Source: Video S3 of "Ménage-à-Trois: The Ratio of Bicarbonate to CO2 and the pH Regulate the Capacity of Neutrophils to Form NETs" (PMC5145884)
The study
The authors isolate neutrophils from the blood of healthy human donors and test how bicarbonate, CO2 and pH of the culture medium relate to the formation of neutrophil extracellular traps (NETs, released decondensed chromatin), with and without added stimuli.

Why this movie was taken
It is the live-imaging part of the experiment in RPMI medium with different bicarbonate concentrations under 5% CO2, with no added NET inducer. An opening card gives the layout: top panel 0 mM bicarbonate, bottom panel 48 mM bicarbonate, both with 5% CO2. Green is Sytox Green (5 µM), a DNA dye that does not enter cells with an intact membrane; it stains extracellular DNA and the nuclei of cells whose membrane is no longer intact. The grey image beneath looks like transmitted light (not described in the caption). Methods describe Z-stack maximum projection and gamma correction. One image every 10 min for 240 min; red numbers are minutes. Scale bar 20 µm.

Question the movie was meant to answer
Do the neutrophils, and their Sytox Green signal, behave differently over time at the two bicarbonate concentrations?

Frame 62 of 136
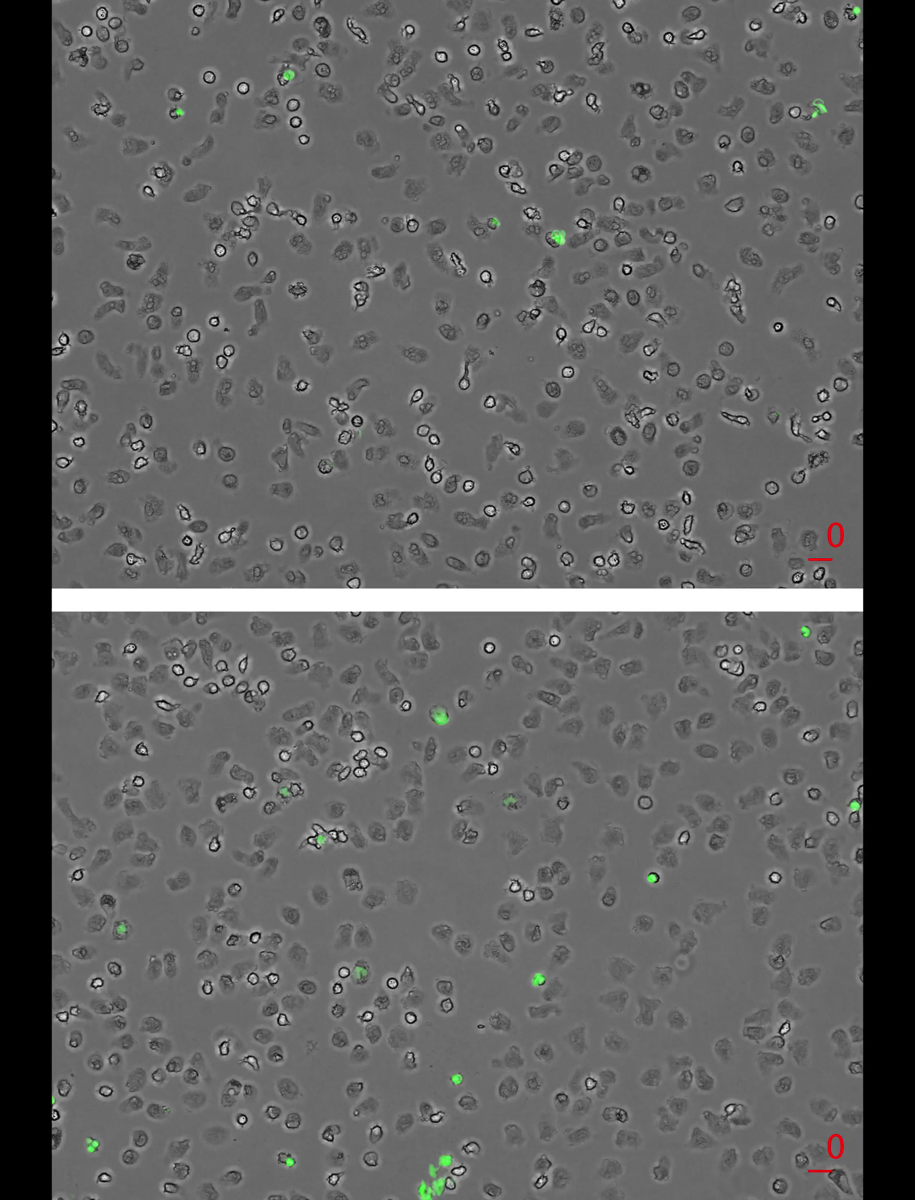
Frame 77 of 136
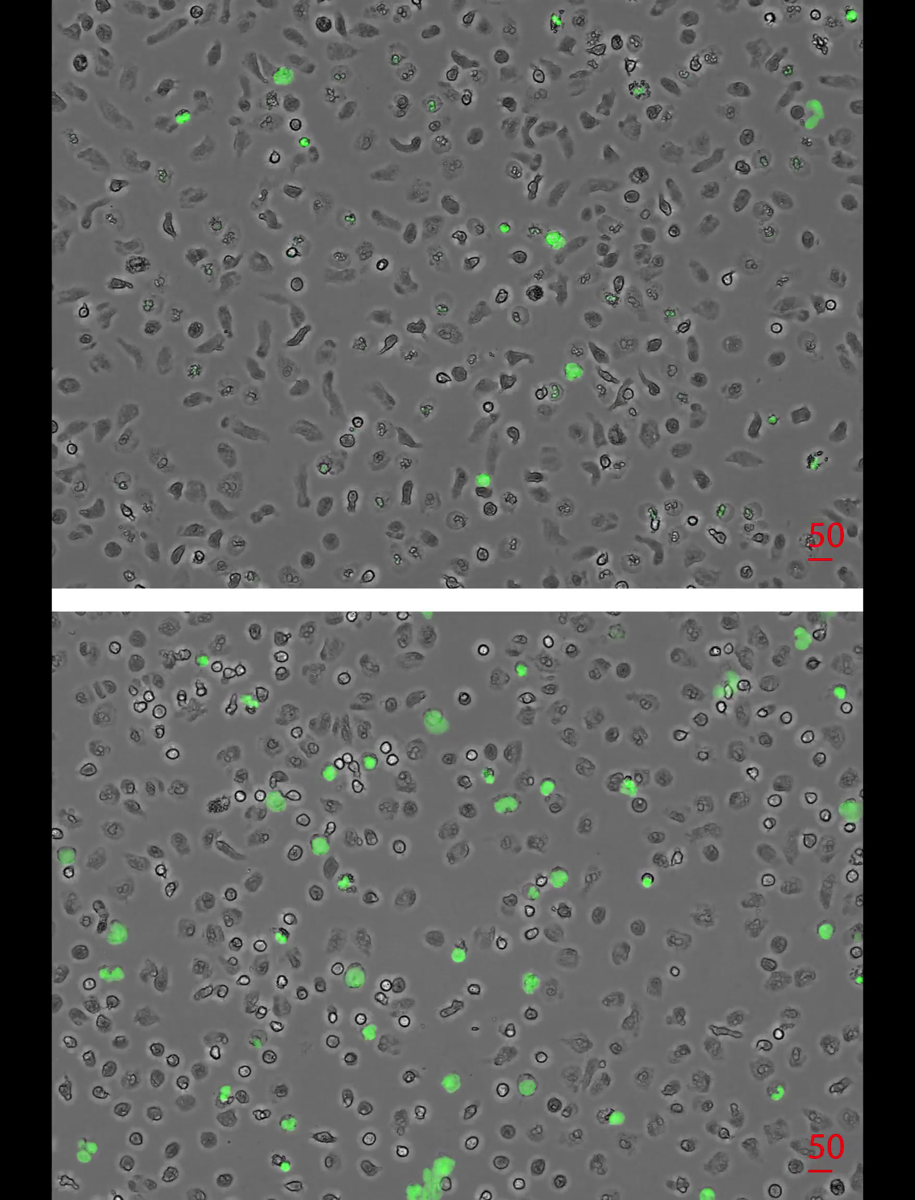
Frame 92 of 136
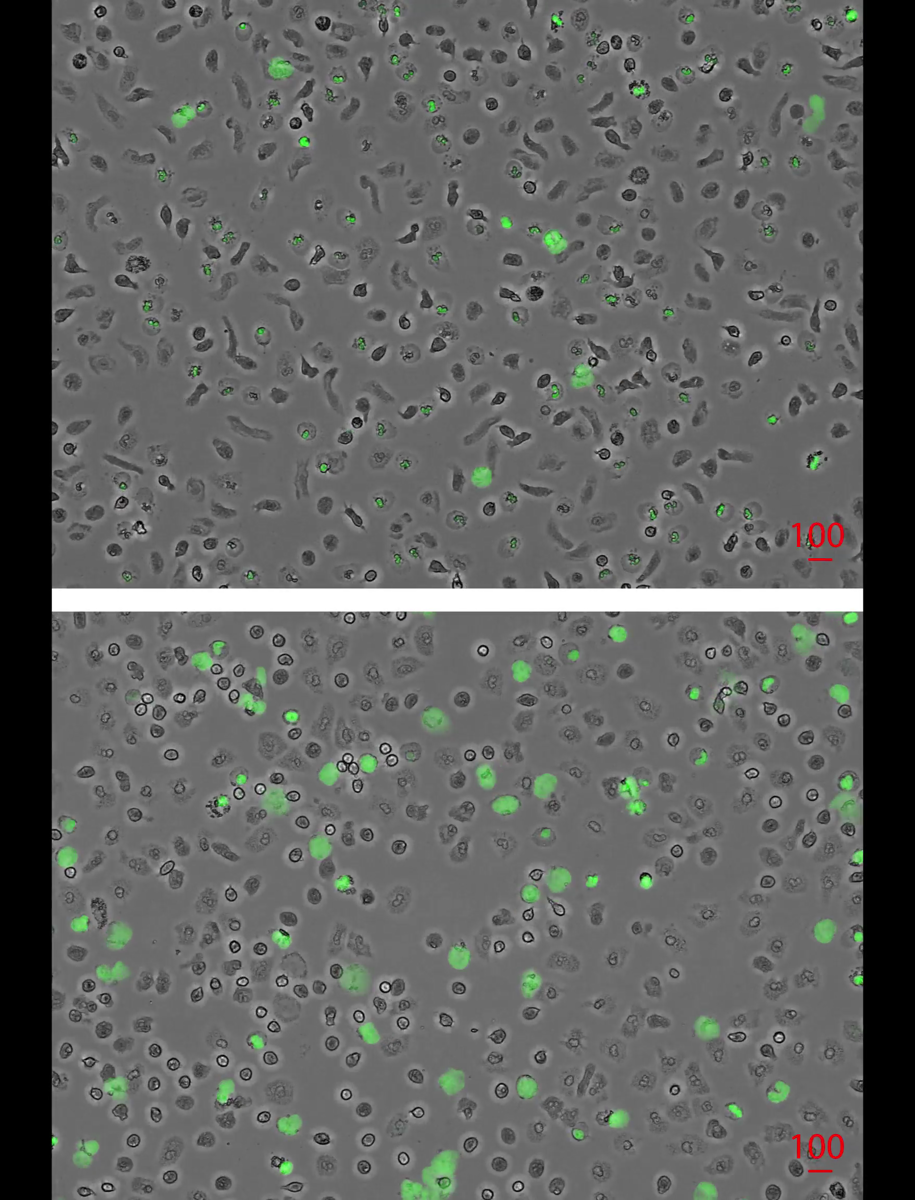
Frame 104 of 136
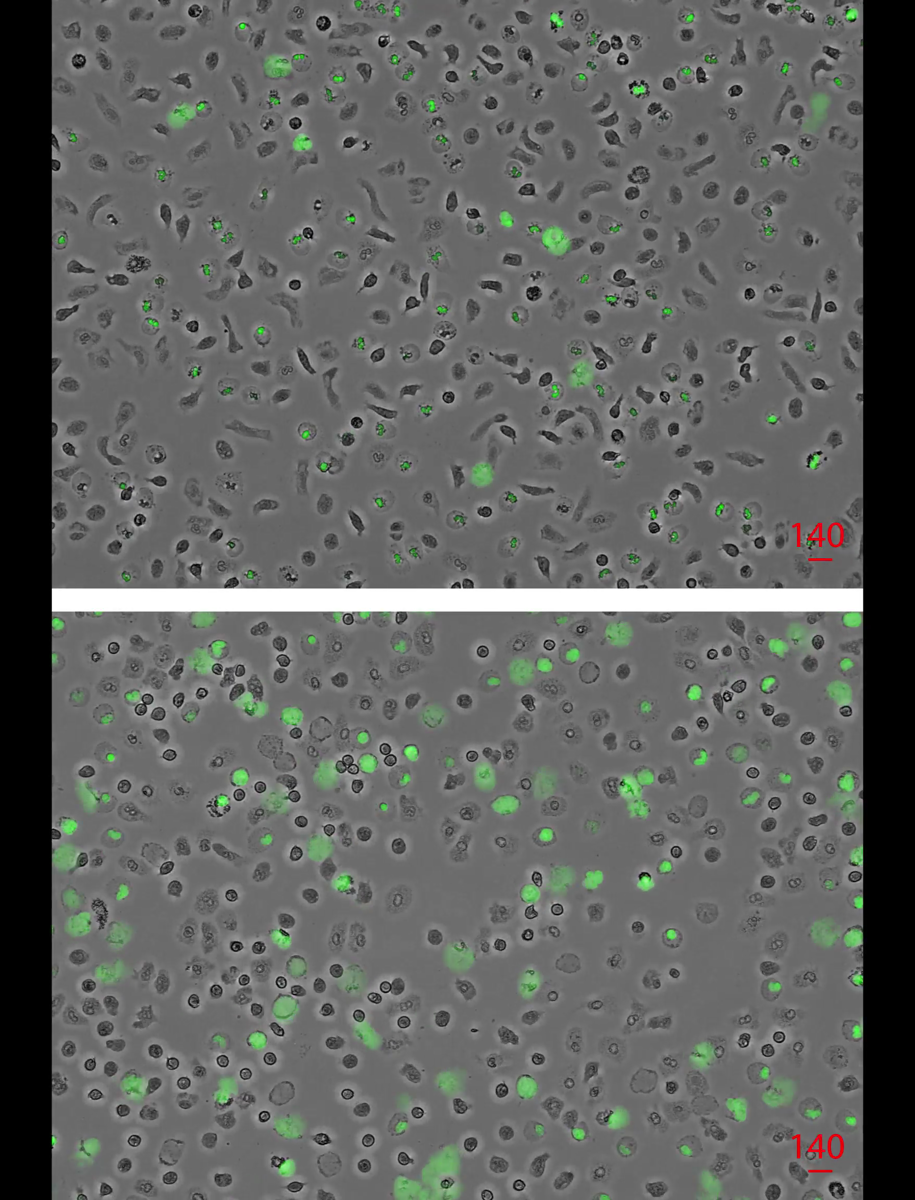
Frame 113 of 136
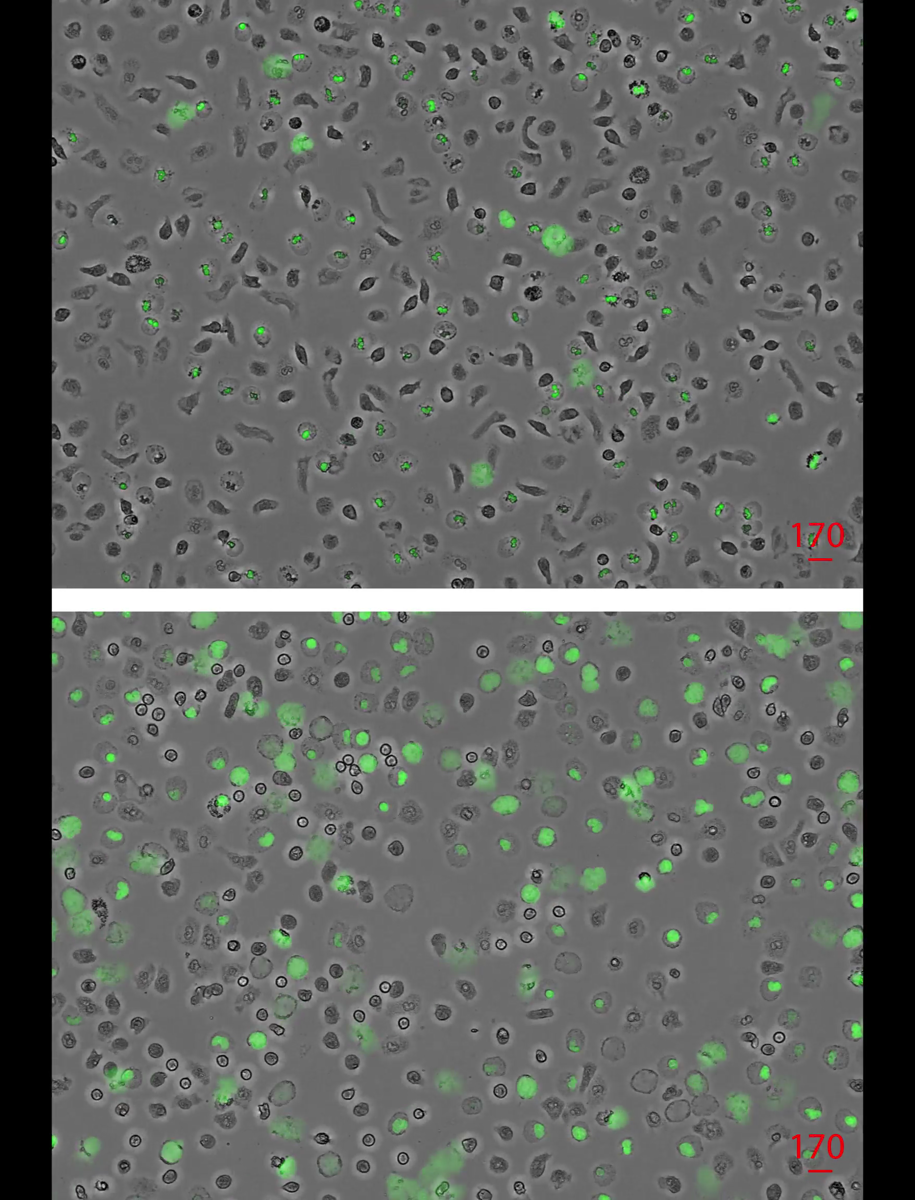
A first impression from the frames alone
In the commoner route, the nucleus swells after the membrane has already become leaky. Seen: most newly lit cells show small, compact or lobed nuclei first, and many become broad rounded masses over 20 to 40 min. This is the reverse of the sealed-disc order in the same well. Inference: there may be two death routes, or chromatin may be loosened by direct contact with alkaline, calcium-containing medium once the membrane fails (PAD4 activation, protease action or passive swelling). If passive, the large Sytox area at 48 mM would partly measure post-mortem chemistry instead of NETosis.

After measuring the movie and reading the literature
Neutrophil nuclei often swell after the membrane leaks
In high-bicarbonate medium the DNA dye entered 154 of 173 tracked dying neutrophils while the nucleus was still compact, and half of those nuclei (77 of 154) then at least doubled in area within 40 minutes; why they swell was not tested.

What is untested comes first: no permeabilisation, calcium, inhibitor or citrullination test accompanies these movies, so the cause of swelling is open.

The first reader saw nuclei in the 48 mM well light up small and only later become broad. That order is there. I tracked Sytox objects through 25 time points and measured area at half of each object's own brightness. Among cells that lit after the start, 154 of 173 were compact when dye entered; 77 of 154 at least doubled within 40 min. Early deaths swelled more often (20 of 24) than late ones (15 of 40). Of 107 followed for 80 min, 61 became large and 22 stayed small. Growth continued after dye loading in 85 of 107, so this is expansion rather than slow staining.

Was the nucleus already expanding before leakage? In S1, Hoechst shows sealed nuclei and PI reports leakage every 30 s. In 9 of 11 cells most of the area was gained after PI onset, reaching about 200-320 square micrometres; one cell gained most before it and one did not swell. In 10 of 11 some growth came at or just before PI onset, so loosening and leakage begin close together. In the S5 DIDS panel the three cells followed for 10 min grew more before PI onset than after. S1 uses HBSS with 75 mM bicarbonate, so transfer to this well is inference.

Does alkaline medium loosen chromatin by contact? The evidence is split. Cells already leaky at the first time point grow in every medium, including 20 of 22 at pH 6.6 and 4 of 5 in 0 mM, so alkalinity is not required in those cells. Yet cells that leak later rarely swell in acidic wells: 1 of 81 in 0 mM and 0 of 9 at pH 6.6. The late 0 mM nuclei are shrunken and dim before staining, so medium and chromatin state cannot be separated. My best guess is lytic, calcium-type death with chromatin still able to relax; alkalinity may contribute.

The source paper reports decondensation as an outcome and plots whole-well fluorescence; in the text and Figs 1, 3 and 4 I found no order of events. The nearest paper I opened describes rapid PI entry and a course different from PMA with ionomycin; a review separates membranolytic death from NETosis; the same group decondensed isolated nuclei with PAD4 and calpain. What remains new is the counted order in bicarbonate alone: a new case of a known kind.

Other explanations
1. Alkaline, calcium-containing medium loosens chromatin on contact (reader's idea). For: late-lit compact nuclei swell in 61 of 107 at 48 mM but 1 of 81 in 0 mM and 0 of 9 at pH 6.6. Against: t0-lit nuclei swell in 20 of 22 at pH 6.6 and 4 of 5 in 0 mM, and late 0 mM nuclei are already shrunken and dim before staining, so medium and chromatin state are confounded. As a strict requirement in all cells: 0.05. As a contributor in late-dying cells: 0.35, not excluded.
2. Passive physical swelling with no pH requirement: about 0.3, overlapping with the best explanation; no test separates it from enzymes.
3. Dye loading or bloom looks like growth: contributes early (intensity rises), but 85 of 107 grow >=1.5x after loading. As the main cause: 0.05.
4. Classical NETosis, decondensation before rupture. For: up to 19 of 173 start broad in 48 mM and 117 of 191 in 48 mM+PMA (PMA inflated by haze and merges); small pre-PI growth in S1 and larger in S5 DIDS. As the main route in unstimulated 48 mM: 0.15.
5. Ordinary necrosis or isolation damage: likely for t0-lit cells; partial contribution to later ones 0.3.
6. Two distinct routes versus one continuum in 48 mM: cannot tell.

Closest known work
Nearest opened: PMC5423591 (passages), live Hoechst/PI imaging of ionomycin and PMA. PI-positive counts rise very rapidly with ionomycin, DNA then slowly leaks out, the course differs from PMA, endpoints look alike, and the difference is missed without early time points. Same: stimulus-dependent course with early membrane leak. Differs: ionophore rather than bicarbonate; its figure was not seen.
PMC6817590 (opened, passages), same group's follow-up: Sytox enters once the membrane is disrupted, decondensation gives larger area and lower intensity, PAD4 plus calpain (or elastase) decondenses isolated nuclei; lists bicarbonate/pCO2 changes among calcium-type triggers. Differs: no leak-versus-swelling order for bicarbonate found.
PMC5095114 (opened, passages): review separating membranolytic, calcium-driven hypercitrullination from NETosis, where decondensation precedes rupture. Differs: no bicarbonate timing.
Not opened (search results only): PMC6138659 chromatin swelling drives NET release; PMC5778117 bicarbonate raises PAD activity; PMC5767187 alkaline pH promotes ionophore NETs.
What is left as new: single-cell counts of the leak-then-swell order in unstimulated 48 mM bicarbonate, and swelling of already-leaky nuclei at pH 6.6.

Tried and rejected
Dye loading as the main cause: not sufficient. Drift and repeated time points: excluded. Alkalinity as a requirement in all cells: rejected by t0-lit cells, not by late-lit cells. 0 mM late-lit cells as a clean 'permeabilised stays compact' control: not accepted, those nuclei are shrunken and dim already. S5 DIDS panel: 8 of 9 cells take PI, most too late to follow; the three with 10 min of follow-up go against the order. S6 not measured. Broad-first count in 48 mM+PMA not trusted (haze, merges).

